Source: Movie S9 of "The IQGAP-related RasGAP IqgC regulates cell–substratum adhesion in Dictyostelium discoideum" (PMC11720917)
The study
The authors ask whether and how IqgC, an IQGAP-related protein with RasGAP activity, takes part in the attachment of Dictyostelium discoideum amoebae to the surface beneath them, using mutants, fluorescent proteins, detachment and migration assays.

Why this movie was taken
To film paxillin B, an adaptor protein used as a marker of adhesion complexes, in a cell lacking IqgC, for comparison with a wild-type cell. A vegetative iqgC-null cell expressing YFP-PaxB (yellow) moves freely on glass. TIRF microscopy (penetration depth 100 nm) shows only fluorescence close to the glass, at the cell's ventral side. Single panel; 1 s between frames; the clock reads 00:00 to 02:00 (min:s). Scale bar 10 µm.

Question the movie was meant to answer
How is YFP-PaxB distributed at the ventral surface of a cell without IqgC, and how does this change over time?

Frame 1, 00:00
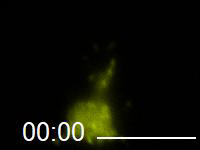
A Dictyostelium amoeba crawls by pushing out actin-driven protrusions, gripping the substrate through small, short-lived ventral adhesions, and peeling its rear away. It lacks true integrins; from other work, integrin-like Sib proteins, talin and the adaptor paxillin B (PaxB) help link membrane to actin at these sites. Cytosolic PaxB is recruited into foci that in wild-type cells typically form, stay nearly fixed to the glass as the cell passes over, and dissolve. IqgC, an IQGAP-related RasGAP, is missing here, so the movie asks whether PaxB still assembles into such foci and how long they last without it.

At the start, the cell touches the glass in two unequal regions. A broad contact about 4–5 µm wide carries mostly diffuse YFP-PaxB, probably a cytosolic pool within reach of the evanescent field, with only one or two slightly denser patches. A narrow extension bears a few small PaxB concentrations along its length, which are candidate adhesion foci. The dim neck between them suggests membrane lifted slightly off the glass there, although a thin cytoplasmic layer could look similar. Very faint spots beyond the extension may be weak contacts of the same cell. PaxB can therefore reach the ventral cortex without IqgC, but one frame cannot show focus lifetime, or which end leads.

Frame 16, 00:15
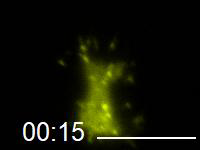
The iqgC-null cell is extending its grip toward the narrow extension, which now looks like the leading side, and PaxB assembles into discrete foci there without IqgC. Diffuse YFP-PaxB fills the dim neck within about 8 s, joining the two contacts as the ventral membrane probably settles onto the glass and cytoplasm enters. The front then widens into two arms, while the flank of the broad contact opposite the row of dense foci draws in by about 1 µm. A short lobe at the body's base touches down by 00:03 and is almost gone by 00:10, so not every new contact is kept.

A new cluster of foci appears ahead of the front by 5 s and persists. Two foci in the extension and a faint one beside the body stay nearly fixed for the whole interval as the footprint changes around them, as expected of substrate-anchored adhesions. Isolated foci beyond the diffuse area are probably points where overhanging membrane or filopodia touch down. Foci along one flank of the body grow in place: the brightest about doubles in intensity over the 15 s and stands out nearly three times more strongly from its surroundings, so PaxB is accumulating at a fixed site.

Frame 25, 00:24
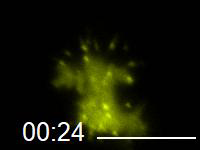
The iqgC-null cell is spreading its ventral contact sideways in several directions, while its PaxB foci hold their places on the glass. One front arm reaches an isolated focus by about 18 s, and that focus then brightens, consistent with more PaxB joining it as contact is secured. A second lobe grows beside the broad body. On the opposite side of the front, a strip of YFP-PaxB appears by 20 s separately from the main footprint, then widens and fuses with it by 24 s. This supports the idea that overhanging membrane settles onto the glass from above, rather than the contact edge simply advancing.

The new lobes are mostly diffuse, so close contact here seems to spread without dense foci throughout. The paired foci in the body and the faint one beside it barely move, and a small focus sharpens at the body's opposite edge. With lobes forming at both ends and no clear rear retraction, my earlier assignment of a leading side is less secure.

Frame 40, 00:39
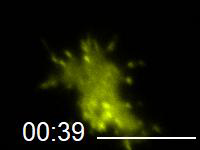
The iqgC-null cell is now drawing in its two front arms while its PaxB foci stay put, so foci and close membrane contact come and go independently. The arm that had reached an isolated focus withdraws after about 26 s, yet that focus remains in place, detached from the diffuse footprint. It therefore does not need surrounding close contact to persist, and is probably still joined to the cell by membrane lifted out of the evanescent field. The opposite arm shrinks to narrow, focus-bearing processes, probably filopodia or retraction fibres; a similar thin process appears beyond the body by about 32 s. The body's side lobe keeps its hold, and separate PaxB spots appear beyond it from about 30 s, so total contact hardly changes.

The paired foci in the body brighten, enlarge and nearly merge without moving, most strongly at 36–39 s. Net PaxB recruitment could explain this, although the diffuse signal around them rises too. One focus inside the extension fades by about 32 s, so disassembly also occurs without IqgC. The faint focus beside the body has held since the opening interval. Diffuse signal meanwhile advances among the front cluster, and a notch deepens at the body's far edge, perhaps early detachment, but the cell has barely moved overall.

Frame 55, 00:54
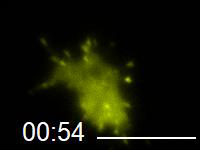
The iqgC-null cell is giving up contact at the broad body's end while filling in one front arm, a modest shift toward the front. The body's side lobe holds until about 46 s, then leaves the evanescent field within roughly 3 s; the PaxB focus beyond it nearly disappears at the same time. This fast loss suggests the lobe peeled off, probably pulled in by cortical tension, rather than shrinking gradually. At the front, diffuse YFP-PaxB spreads between the arm's thin processes, and one process gains a PaxB spot at its tip.

The foci behave individually. The paired body foci dim and the lower almost merges into the diffuse pool, so their earlier enrichment was temporary. An isolated focus beside the flank instead becomes brighter and more compact from about 46 s without moving, showing PaxB recruitment outside the broad contact. Bleaching cannot explain these opposite changes. The front cluster also stays put as diffuse contact recedes from around it.

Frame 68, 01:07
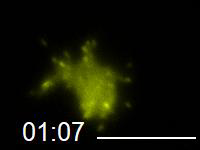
The iqgC-null cell is peeling its rear off the glass, and most of its PaxB foci are left in place as close contact withdraws past them. Release is a progression, not one event: the corner between the body's end and flank recedes from the start of the interval, by about 2 µm overall; the flank draws in by 1 to 1.5 µm, and the body's end holds until about 01:01 before drawing in by about 1 µm. Myosin II-driven cortical contraction probably does the pulling. Two outlying rear foci vanish by about 01:00, while another brightens briefly, then detaches from the footprint and fades. A focus at the flank's edge likewise becomes isolated without moving.

The brightest flank focus dims by about 58 s, so its PaxB enrichment was short-lived, but a weak spot remains. By 01:07 a faint strand links it to the body, supporting the idea that isolated foci stay joined by thin membrane.

Of the paired body foci, the lower is lost at about 01:00–01:02 as the withdrawing edge nears it, while the upper rebrightens in place, so its earlier dimming was a fluctuation, not the start of disassembly. In one front arm, a focus enlarges and brightens from about 01:00, probably by PaxB recruitment, yet the front scarcely advances.

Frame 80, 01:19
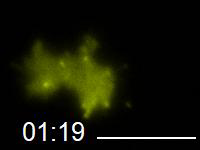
The iqgC-null cell now advances, spreading a broad front lobe while its rear gives up contact. Diffuse YFP-PaxB extends past the arm's enlarged focus by 01:11, widens from about 01:14, and by 01:19 fills the space between the front arms in a lobe about 5 µm across, adding roughly 10 µm² of contact. Arp2/3-driven actin protrusion, with overhanging membrane settling onto the glass, probably produces this. That restores my earlier assignment of the leading side.

The arm's focus stays fixed, dimming near 01:11 and recovering, and ends up inside the lobe, so this PaxB site preceded the broad contact and may have helped secure it. The lobe shows few new foci so far, although focus softens from about 01:15 and faint ones could be missed.

At the rear, the focus beyond the edge is gone by about 01:13, and the margin hollows between two remaining attachments: a narrow tail, probably held under tension, and the upper body focus, which dims in place as the edge reaches it. Along the flank, one outlying focus disappears between 01:17 and 01:19 while another persists, so release remains site by site without IqgC.

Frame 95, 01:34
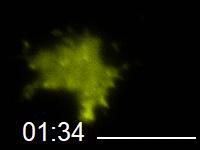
The iqgC-null cell redistributes close contact around its front and flanks without a lasting net advance, while PaxB accumulates in its tail. The front lobe, including the side bearing the enlarged focus, draws in by about 1 µm by 01:24–01:26, losing roughly a third of its contact. The loss is real, though a blurred moment at 01:23 followed by sharper focus makes its edge look more abrupt. The enlarged PaxB focus dims but stays put, ending at the edge. The lobe then spreads again, regaining most of that area by 01:29. Close contact also fills the recess between the front and the neighbouring side arm by 01:29, then recedes there, leaving small separate patches, probably membrane touching down. On the opposite flank a short new lobe appears by 01:24 and has partly withdrawn by 01:34. The cell is thus probing several directions at once.

The tail stays anchored, but from about 01:28 it widens and brightens strongly. PaxB recruitment to a loaded adhesion could explain this, but so could myosin II-driven contraction pressing more cytoplasm against the glass; the broad signal does not separate them. Nearby, the upper body focus gives way to a pointed, probably taut process, and the lower outlying flank focus disappears after 01:29. Two interior foci hold position but lose contrast against the diffuse pool.

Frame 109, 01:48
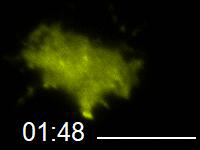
The iqgC-null cell spreads close contact to both sides of its anchored tail, resembling competing protrusions more than one stable front; its contact area grows by more than a third, mostly after 01:42. One side first draws in by about 1 µm by 01:39, leaving a PaxB focus isolated, then re-expands from about 01:43 and reaches that fixed site by 01:46–01:48. On the opposite flank, separate patches touch down from about 01:36 and join into a spiky arm by 01:41; further patches then merge into a broad lobe by about 01:46, which is still growing at 01:48. This again fits overhanging membrane settling onto the glass.

The tail tip stays fixed while its broad signal narrows, mostly by 01:42, into a compact, bright PaxB focus. Cytoplasm pressed against the glass now explains this less well than PaxB enrichment at a loaded adhesion, although tension is only inferred. The pointed process beside it fades. The two interior foci I described as losing contrast stand out again in place, so that was temporary. From 01:41 a dim patch opens between the foci and the edge opposite the tail, perhaps lifted ventral membrane or an organelle excluding cytoplasm.

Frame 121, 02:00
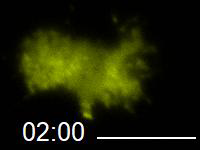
The iqgC-null cell ends the movie spreading into two opposed lobes, still held by its tail, so neither protrusion has won. On one side, the lobe first pushes outward until about 01:56; its tip then pulls back by about 0.5 µm while close contact fills in sideways by up to about 2 µm, reaching PaxB foci that had stayed fixed at and beyond its edge. Its spreading has turned more than stopped. On the other, a new arm appears in patches from about 01:52 and consolidates toward outlying foci by 02:00. Broad contact again follows pre-existing PaxB sites, and total contact grows by about a fifth.

Diffuse YFP-PaxB thins between the lobes as it strengthens in both, probably as cytoplasm and close contact shift into them. The tail narrows and its tip focus dims by about 01:54, yet it stays put and partly recovers by 02:00, so it has not released. The two interior foci fade from about 01:52; slight defocus, worst at 01:55, prevents calling this disassembly.

PaxB thus forms stationary foci with varied lifetimes without IqgC; whether their number or duration is altered requires the wild-type comparison.

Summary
A Dictyostelium amoeba moves by spreading membrane onto the glass, holding on at small adhesions where PaxB probably helps couple membrane receptors to actin, and peeling contact away elsewhere. This iqgC-null cell began with a broad body contact and a narrow extension, which were joined within about 8 s. By 00:24 it had spread side lobes among several discrete PaxB foci. It then withdrew its front arms, lost the body's side lobe from the evanescent field within about 3 s near 00:46, and peeled its rear by 1–2 µm between 00:54 and 01:07. A front lobe formed at 01:11–01:19, lost about a third of its contact by 01:26 and largely regained it by 01:29. From about 01:28 the tail brightened and stayed anchored, while contact spread to both sides, leaving two opposed lobes at 02:00. Throughout, foci mostly stayed fixed to the glass as diffuse contact flowed over or retreated past them. The footprint spans about 12 µm at the end. Its centre has shifted by about 4 µm from the original body toward the side of the first extension, so the cell did move, but its protrusions never settled on one direction.

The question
Without IqgC, YFP-PaxB occupies a diffuse ventral pool plus discrete foci within the footprint, along its margins and beyond it (00:24, 01:07). The foci form, fluctuate and disappear individually while staying nearly fixed, wandering only about 0.1 µm. The faint focus beside the body is visible at 00:00, 00:24 and 01:07 and gone by 01:34; two front foci hold position from 00:24 to 01:34. Others are shorter-lived. At 02:00 the signal is mostly diffuse except at the tail, although softer focus may hide foci. The movie answers clearly how PaxB is distributed in this cell. For turnover, the same automatic detection applied to the wild-type companion movie finds a similar density of foci (about half a focus per µm² in both) and similar typical tracked durations (about 10 s, with a few above one minute), though such tracking breaks up long-lived foci that flicker. The laboratory's own review reports that foci live shorter and random migration is less persistent without IqgC [PMC12871552]. One cell of each kind neither shows nor contradicts that.

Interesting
First, isolated PaxB foci often precede broad contact: an arm reached one by 00:24, and lobes later filled in around others. Filopodial or overhanging-membrane adhesions may guide spreading. The sequence is clear, causation is not. Imaging PaxB with a membrane marker, and comparing spreading toward and away from foci, would test it.

Second, close contact expands as separate patches that fuse (by 00:24, 01:36–01:46 and from 01:52). Membrane may settle from above instead of the edge advancing continuously. I am moderately confident; combining TIRF with interference reflection or lattice light-sheet imaging would distinguish real contact from changing cytoplasmic thickness.

Third, the tail brightens broadly at 01:34, then its PaxB narrows into a fixed tip focus that survives to 02:00. This could be load-dependent recruitment, but tension is only inferred, so confidence is low. Traction-force microscopy, acute myosin II inhibition and a co-expressed cytosolic volume marker could separate recruitment from cytoplasmic accumulation.

